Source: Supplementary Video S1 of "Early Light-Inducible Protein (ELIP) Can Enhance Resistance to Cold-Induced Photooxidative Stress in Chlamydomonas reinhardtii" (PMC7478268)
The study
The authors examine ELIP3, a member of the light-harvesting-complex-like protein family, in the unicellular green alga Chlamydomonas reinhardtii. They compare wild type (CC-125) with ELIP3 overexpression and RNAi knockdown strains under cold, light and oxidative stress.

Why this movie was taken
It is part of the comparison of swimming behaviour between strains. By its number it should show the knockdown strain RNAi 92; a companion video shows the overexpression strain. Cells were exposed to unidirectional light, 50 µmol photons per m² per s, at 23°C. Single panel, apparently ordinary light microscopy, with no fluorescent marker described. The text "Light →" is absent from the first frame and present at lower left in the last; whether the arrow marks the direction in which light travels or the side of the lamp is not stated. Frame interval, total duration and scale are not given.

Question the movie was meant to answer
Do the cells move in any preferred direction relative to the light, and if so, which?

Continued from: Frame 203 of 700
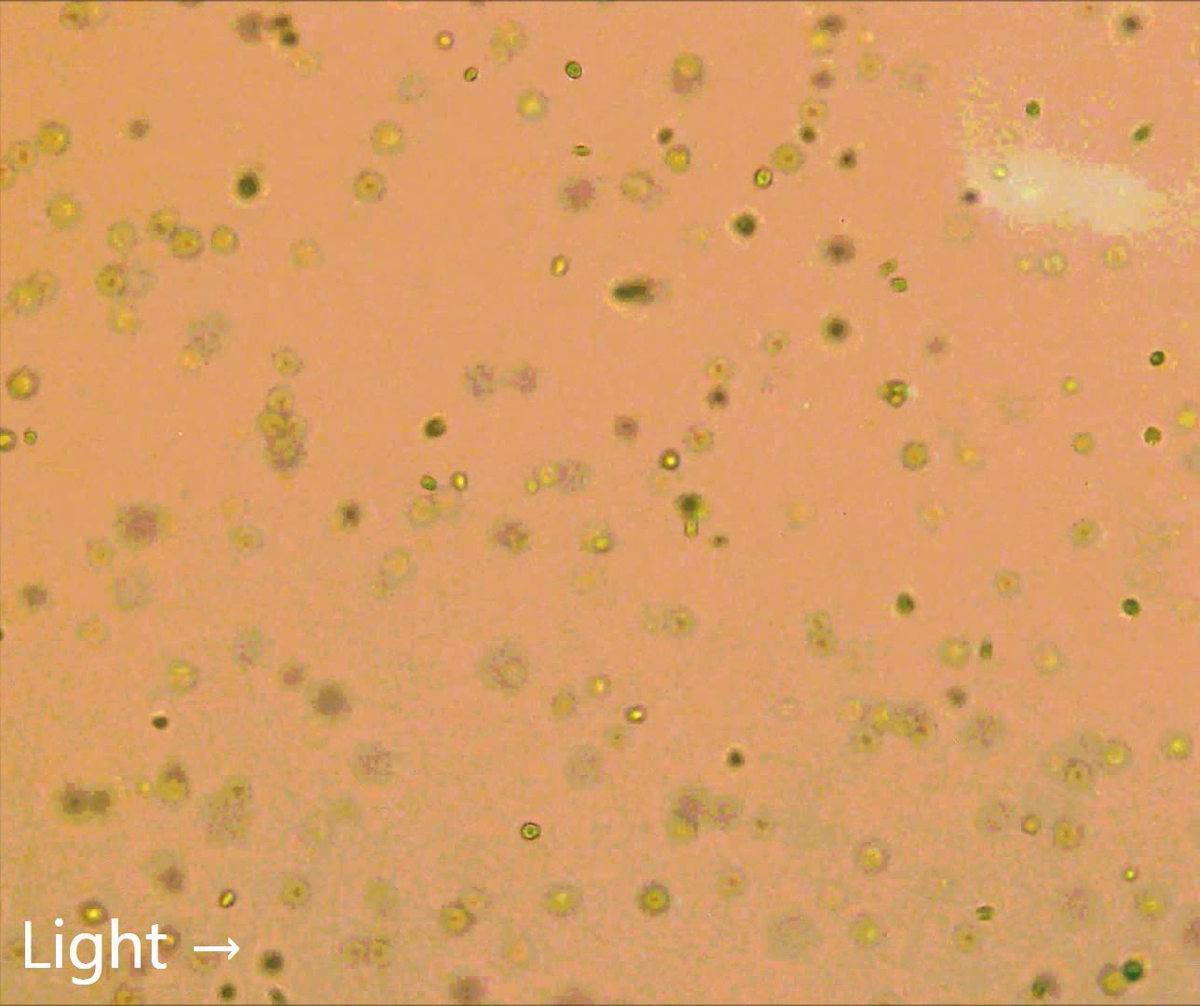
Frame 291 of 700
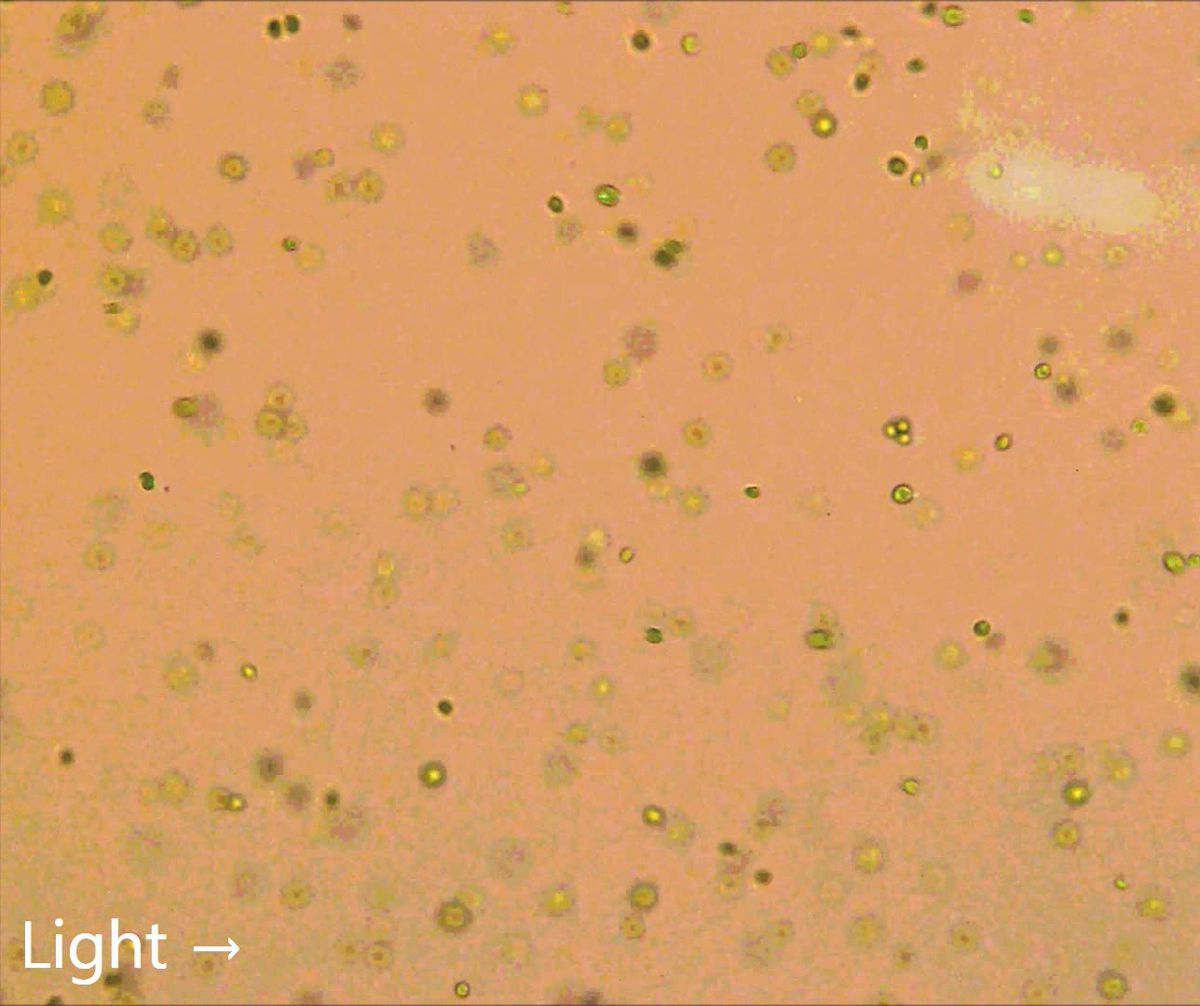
The light is beginning to turn the swimmers onto one axis, and the change happens within this interval. At first the headings are mixed, with a slight leftward excess, which may be chance or a brief early turn. By the middle they are even. In the last part, sideways paths to the right outnumber those to the left by about two to one, and the two longest tracks run nearly level rightward across some 40% of the field. This is what eyespot signals gradually correcting the flagellar beat would give, and it makes the earlier leftward turns poor candidates for the lasting response.

The delay is modest. About 110 frames after the label, a typical swimmer has covered roughly 25 body lengths. In other work, cells took about 2 seconds to align with a light [PMC7616094], or some 15–20 body lengths at the usual speed, so the lag need not mean that the knockdown steers poorly.

Many cells have not joined. One in the upper centre still heads left and upward, and another climbs while drifting right, changing from a blurred disc to a bright-centred cell as it moves in depth. Swimmers cross the bright patch without collecting there. Most settled rings hold position, while the four-cell cluster turns back into focus and drifts slightly downward, still joined.

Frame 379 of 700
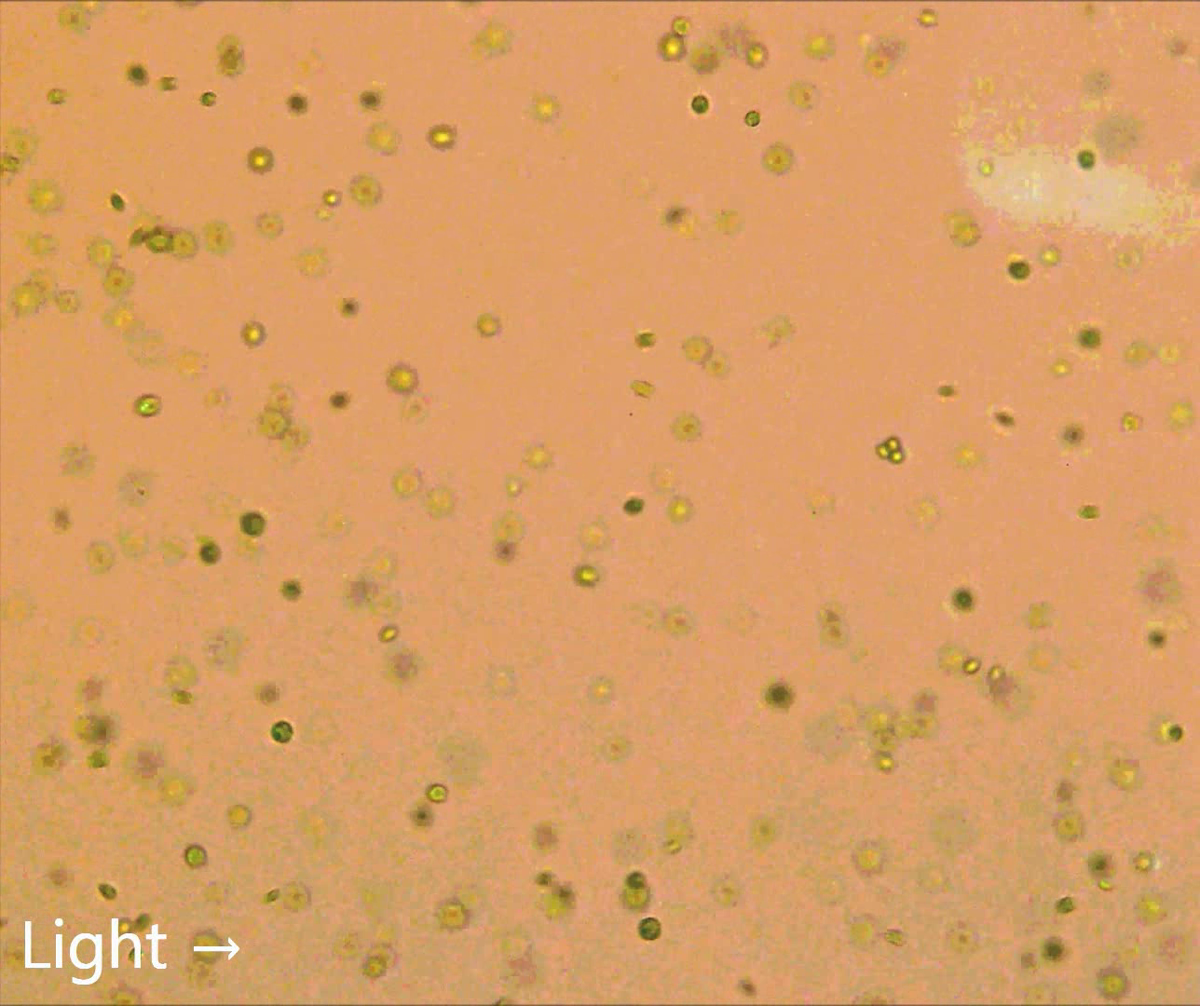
The swimmers now share a rightward course, so phototaxis is the best reading. Of 135 judged paths, 106 gain ground to the right, and sideways paths run right more than four times as often as left. One cell enters from the left edge and swims steadily right and slightly down, sharpening as it nears the focal plane. A dark, blurred swimmer below the centre keeps nearly the same heading in the later part of the interval, and another crosses from the centre toward the right side. Their agreement across separate depths, while settled rings between them stay put, favours flagellar steering over flow.

The eyespot signal is probably correcting each cell's heading through unequal flagellar responses as it rotates. These cells follow the arrow, but whether that means toward or away from the lamp remains unknown.

The response is not uniform: a round cell right of centre mainly descends slowly, and a few others still cross leftward, so steering is incomplete. Swimmers also remain throughout the left side. The four-cell cluster reorients with little net travel.

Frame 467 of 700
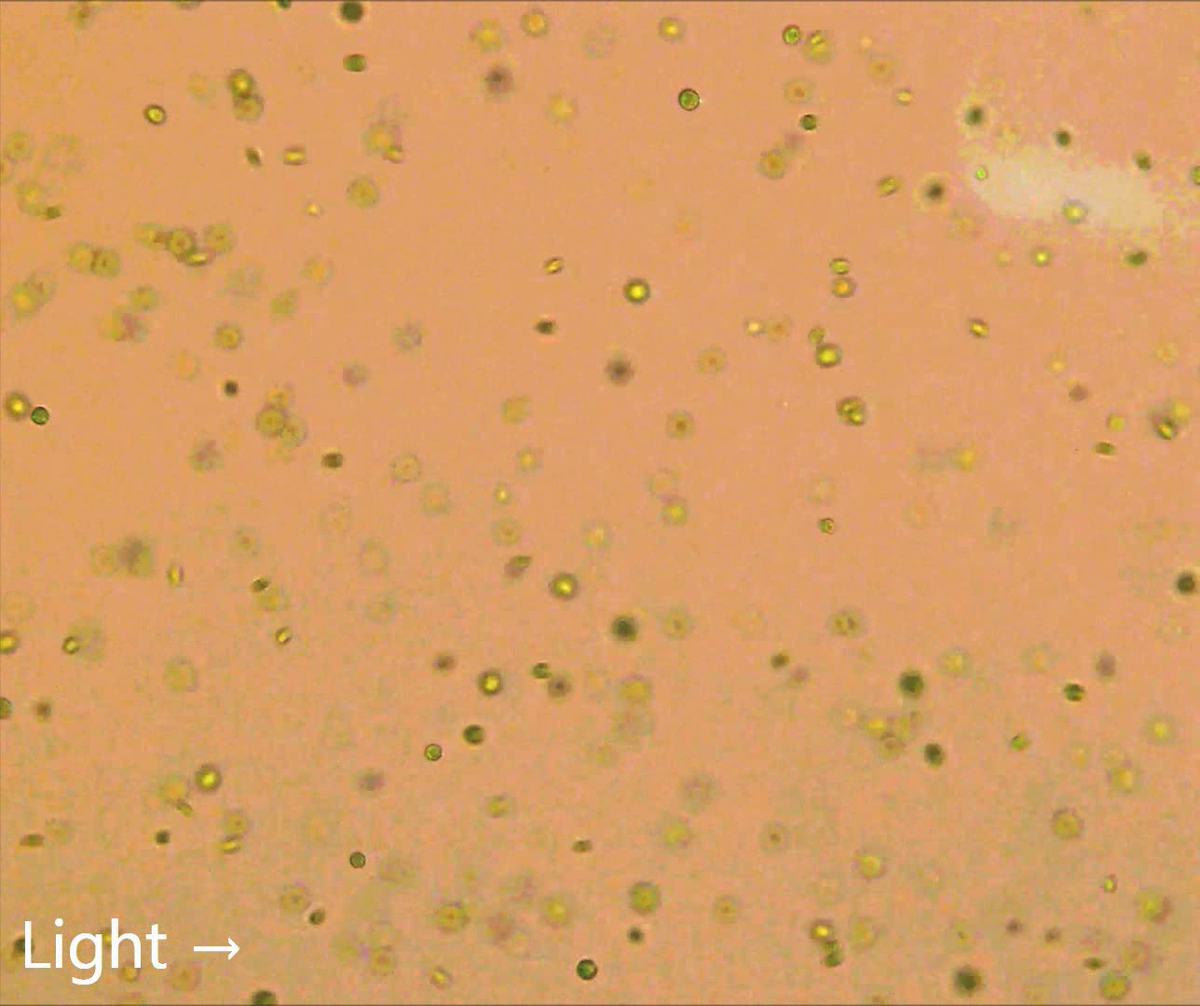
The swimmers hold and tighten their rightward heading: 110 of 124 judged paths now gain ground that way, which strengthens the case for phototaxis. A round cell left of centre crosses more than half the field to the right, drifting slightly downward at a nearly constant pace. Another enters from the left edge and keeps the same course, as do a blurred swimmer below it and several cells in the upper half. One bright-centred cell covers only about a third of the first cell's distance. Settled rings stay put and the attached cluster drifts left and upward by a few body lengths, again excluding bulk flow.

Such sustained paths are what repeated eyespot-driven corrections to flagellar beating would give. A few cells still bend upward or linger, so steering is incomplete.

The right side does not fill, and need not: cells enter on the left and leave on the right, so the field can stay evenly stocked while its swimmers all travel one way. The population moves with the arrow, whose meaning still leaves "toward" or "away" open.

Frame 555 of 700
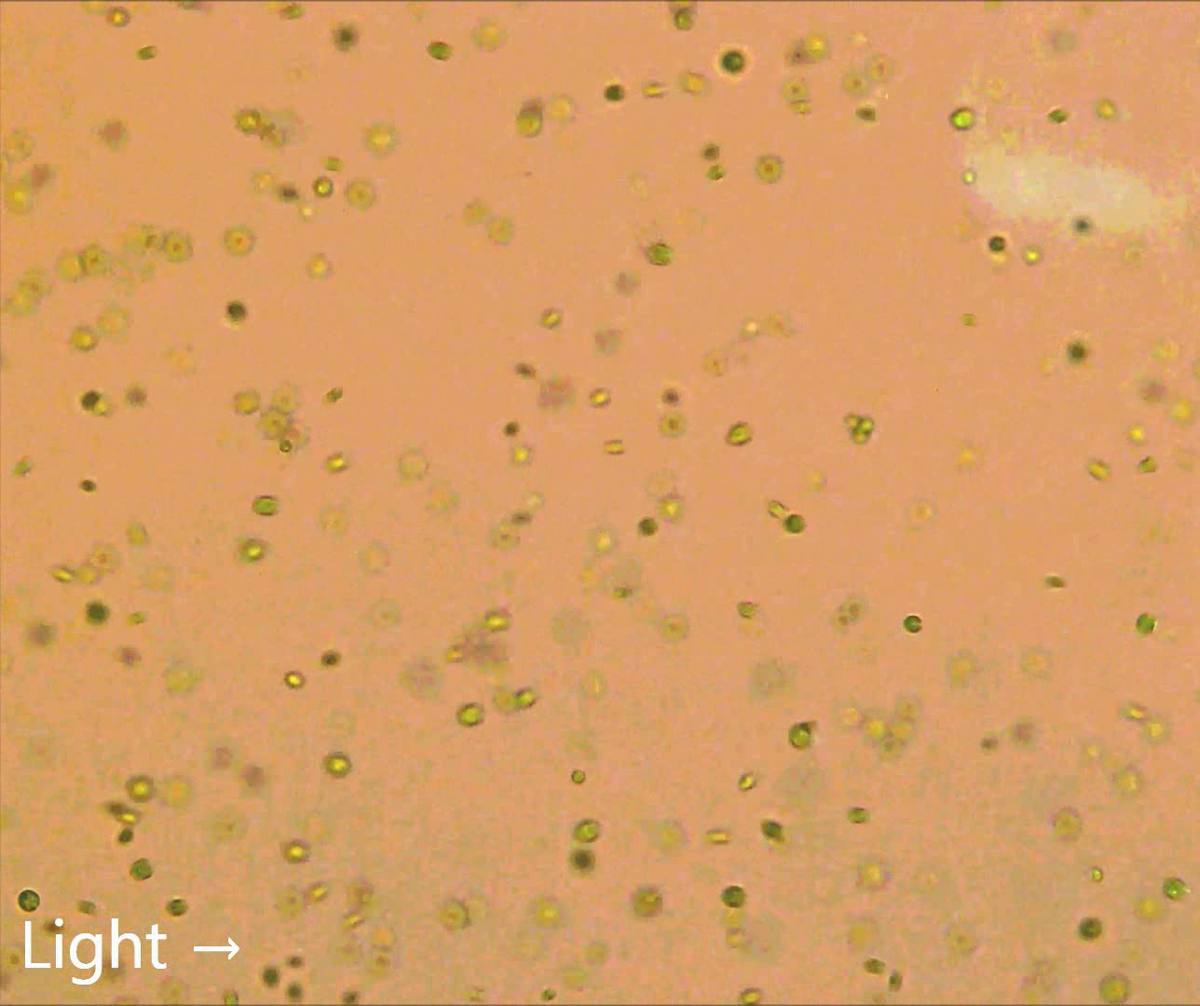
The rightward steering persists, which supports phototaxis over a chance run of similar headings. A dark swimmer near the lower edge crosses about a third of the field to the right on an almost level path. Another, right of centre, does the same at a similar pace until it nears the far side. Attached rings and the clump left of centre stay put as swimmers pass, so flow still does not explain this.

Holding a course for so long probably requires the eyespot to correct the flagellar stroke on successive rotations. I see no general reversal, so there is no sign yet that the response is adapting away or switching sign.

The response remains uneven. A large dark cell in the upper centre creeps only a few body lengths up and right, perhaps because its flagella beat weakly or it swims mostly in depth. The four-cell cluster turns with little net travel; joined cells probably cannot coordinate their steering. Cells still occupy the left side, as expected if newcomers keep replacing those that leave.

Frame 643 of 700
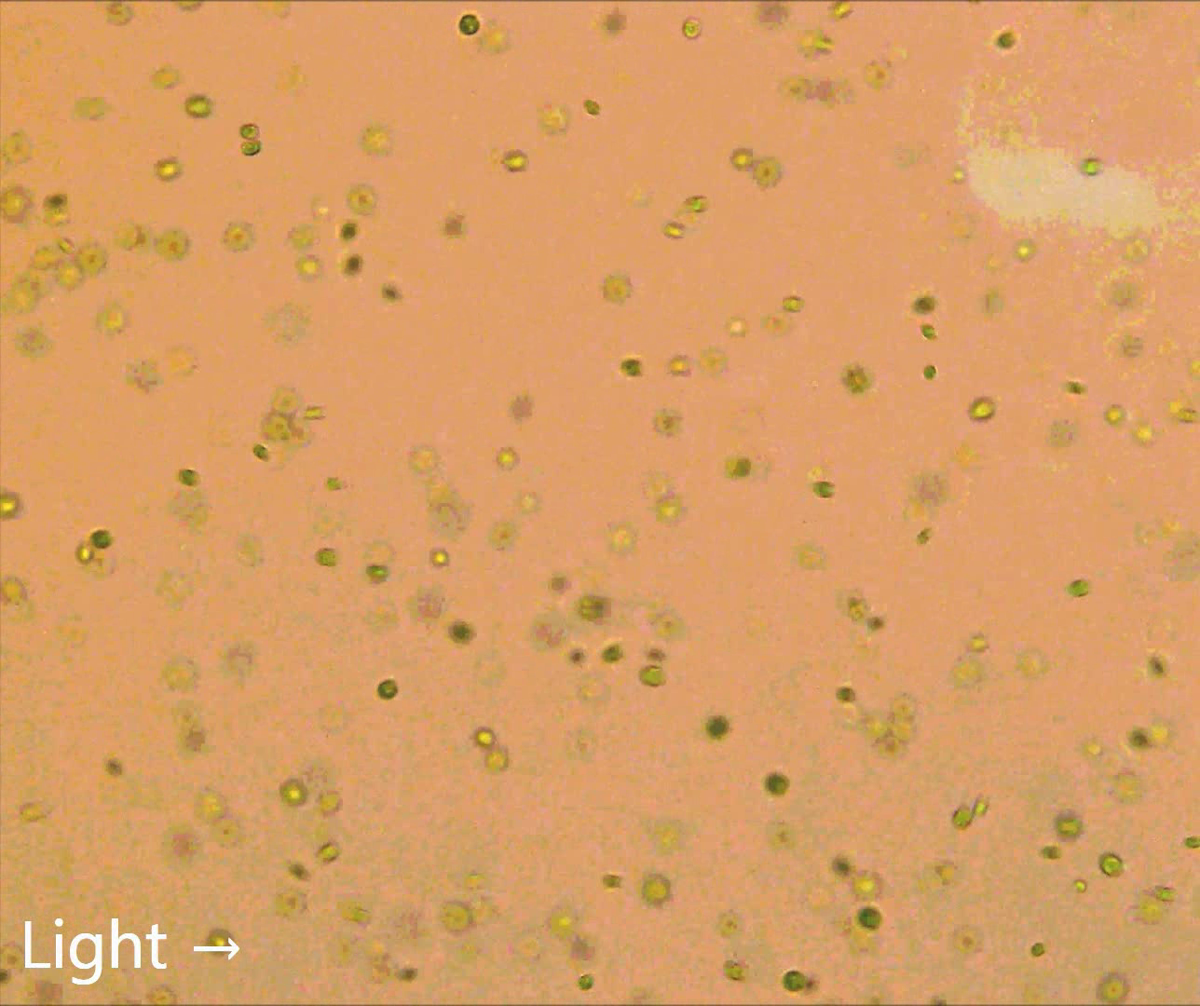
The population is still steering rightward under continued light, with no sign of reversal or adaptation, but the cells differ in how strictly they follow that axis. A bright-centred cell in the lower left appears to travel about a third of the field on a nearly level path, although similar swimmers make its later track less certain. A slower dark cell nearer the left edge descends about as much as it moves right, gaining a bright centre as it changes depth. Both have a rightward component, so the slower cell may be making weaker flagellar corrections rather than ignoring the eyespot signal.

The large dark cell in the upper centre keeps creeping up and right while blurring, which supports travel partly in depth. The four-cell cluster drifts upward by only a few cell diameters, and a touching pair at upper left rotates with little travel, as expected if joined cells cannot steer together. Settled rings remain fixed, again arguing against flow.

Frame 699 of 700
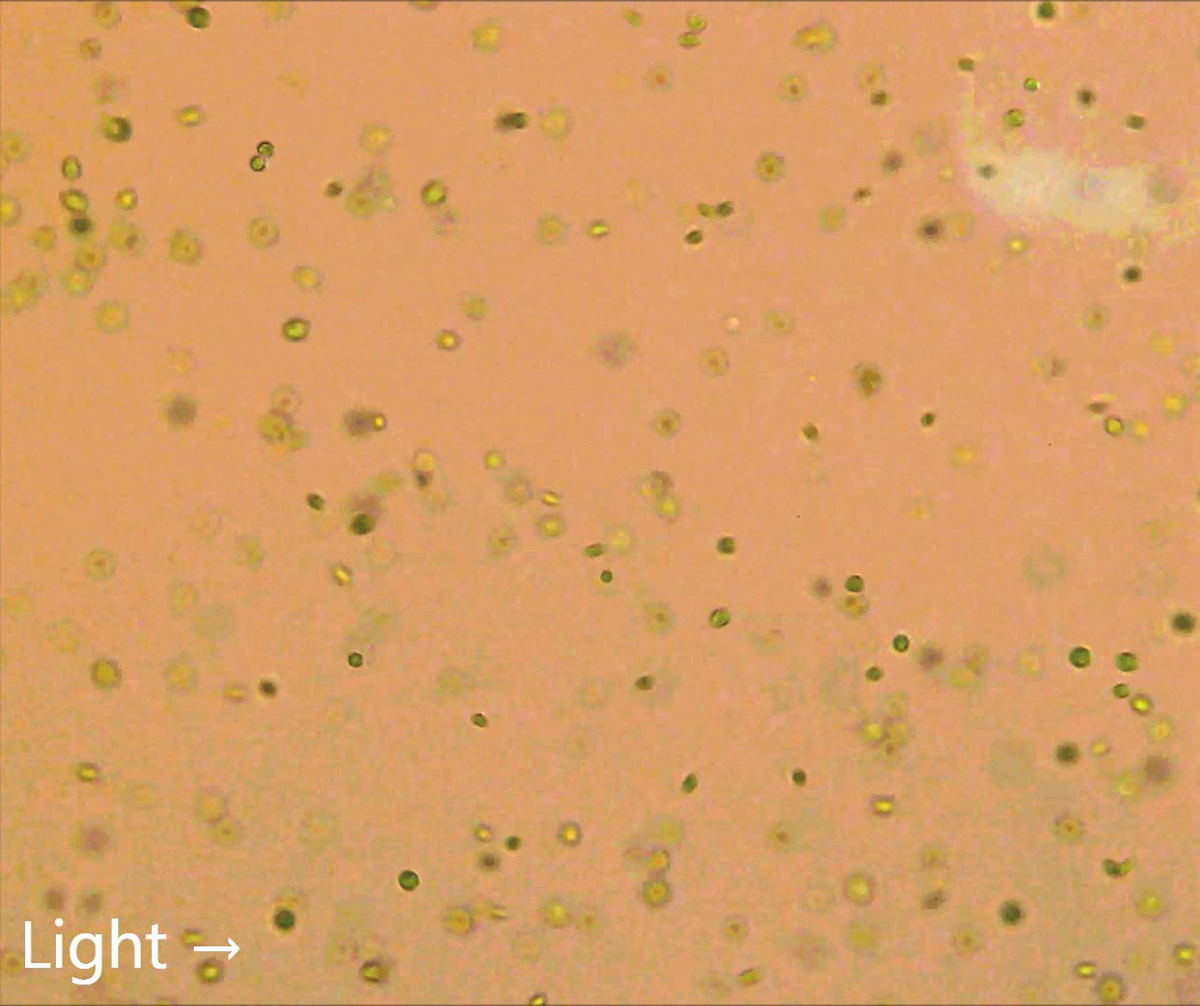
The population keeps steering along the arrow to the end of the movie, with 61 of 70 judged paths gaining ground to the right, so phototaxis remains the best reading. Below the centre, a sharp dark cell swims nearly level to the right, covering about a fifth of the field in the second half of the interval. Another enters from the left edge and heads right while climbing slightly. A third, starting near that edge, takes the whole interval to go a similar distance, rising and blurring as it leaves the focal plane. Swimmers thus share a heading but not a pace, as expected if the eyespot corrects direction while flagellar drive and motion in depth vary between cells.

The settled cells barely move over this interval, but they are not frozen. Since the start, the row at lower right has packed into a tight clump, and settled cells have typically crept about one body length in scattered directions. Slow gliding on surface-attached flagella, known from other work [PMC3679542], could do this, though jostling by swimmers is possible. The upper-left pair mainly rotates.

The rightward heading arose about 100–130 frames after the light label and has not reversed since. Toward or away depends on the arrow's meaning, and any effect of losing ELIP3 needs the other strains.

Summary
*Chlamydomonas* swims with two flagella and rotates as it advances. In other work, its eyespot reads light direction on each turn, and channelrhodopsin-triggered calcium entry unbalances the flagella to steer the cell. Exact times are unknown because no frame interval is given.

From frame 1 to 167, with no light label, swimmers held individual courses and neither side was favoured. "Light →", a bright patch and a slight brightening of the whole field appeared together at frame 169, marking lamp onset. Headings stayed mixed to about frame 250, with at most a slight leftward excess near frames 181–221. A rightward course emerged around frames 265–300, was shared by about four in five swimmers by frames 291–379, tightened to nearly nine in ten by 379–467 and persisted to frame 699 without general reversal. Cells differed in pace and in how closely they kept to the axis.

Settled cells barely moved while swimmers passed them, so flow cannot explain the alignment. Eyespot-guided flagellar steering probably does, though neither structure was resolved.

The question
Yes: after the light comes on, the swimmers come to prefer one direction, rightward along the arrow. Frames 1–167 give the undirected baseline, frames 203–291 show the turn beginning, and frames 291–699 show it established, with 106 of 135 judged paths rightward at first and 104 of 120 in frames 555–643.

The movie answers the question partly. The preferred axis is clear, but its sign is not: rightward is negative phototaxis if the arrow shows light travelling right, positive if it points to the lamp. The bright patch does not settle this. Nor does even spacing argue against steering, since newcomers can replace departing cells. The companion movie carries the same arrow, yet its swimmers go mainly left once its label appears. If it shows the overexpression strain and the lamp stood in the same place, the two strains steer with opposite sign. With one movie per strain, and no wild type filmed here, this does not prove that ELIP3 sets the sign.

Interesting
1. The two movies show opposite headings under the same arrow: in frames 181–291 of the companion, only 21 of 152 judged paths went right. In other work, reactive oxygen species favour swimming toward light and scavengers swimming away [PMC8309459], so ELIP3 level could act through chloroplast redox, which is my guess. I am confident of the opposite headings, less so of the cause. Repeats of all strains with a marked lamp, with oxidants or scavengers added, would test it.

2. Alignment lagged the light by about 100–130 frames, or 25–30 body lengths of swimming, and the light step caused no general halt. In other work alignment takes about 2 seconds [PMC7616094], some 15–20 body lengths, so a slow chloroplast change is not needed to explain this lag. Time-stamped tracking would show whether the knockdown is slower than wild type.

3. Settled cells did not swim along the arrow, but typically crept about one body length over the movie in scattered directions, and one row packed into a clump. Flagellar adhesion, which is stronger under blue than red light in other work [PMC7759384], with slow gliding [PMC3679542], would fit; jostling is possible. I am confident of the creeping, not of the cause. Imaging their flagella, and switching between red and blue light, would separate these.

4. A four-cell cluster turned and drifted with little progress while single cells travelled. It may be unseparated daughters whose flagella, if present, pull in different directions. I am moderately confident they are joined, less so about why. High-magnification imaging for a shared mother wall, then lytic enzyme to free the cells, would test whether each can steer.

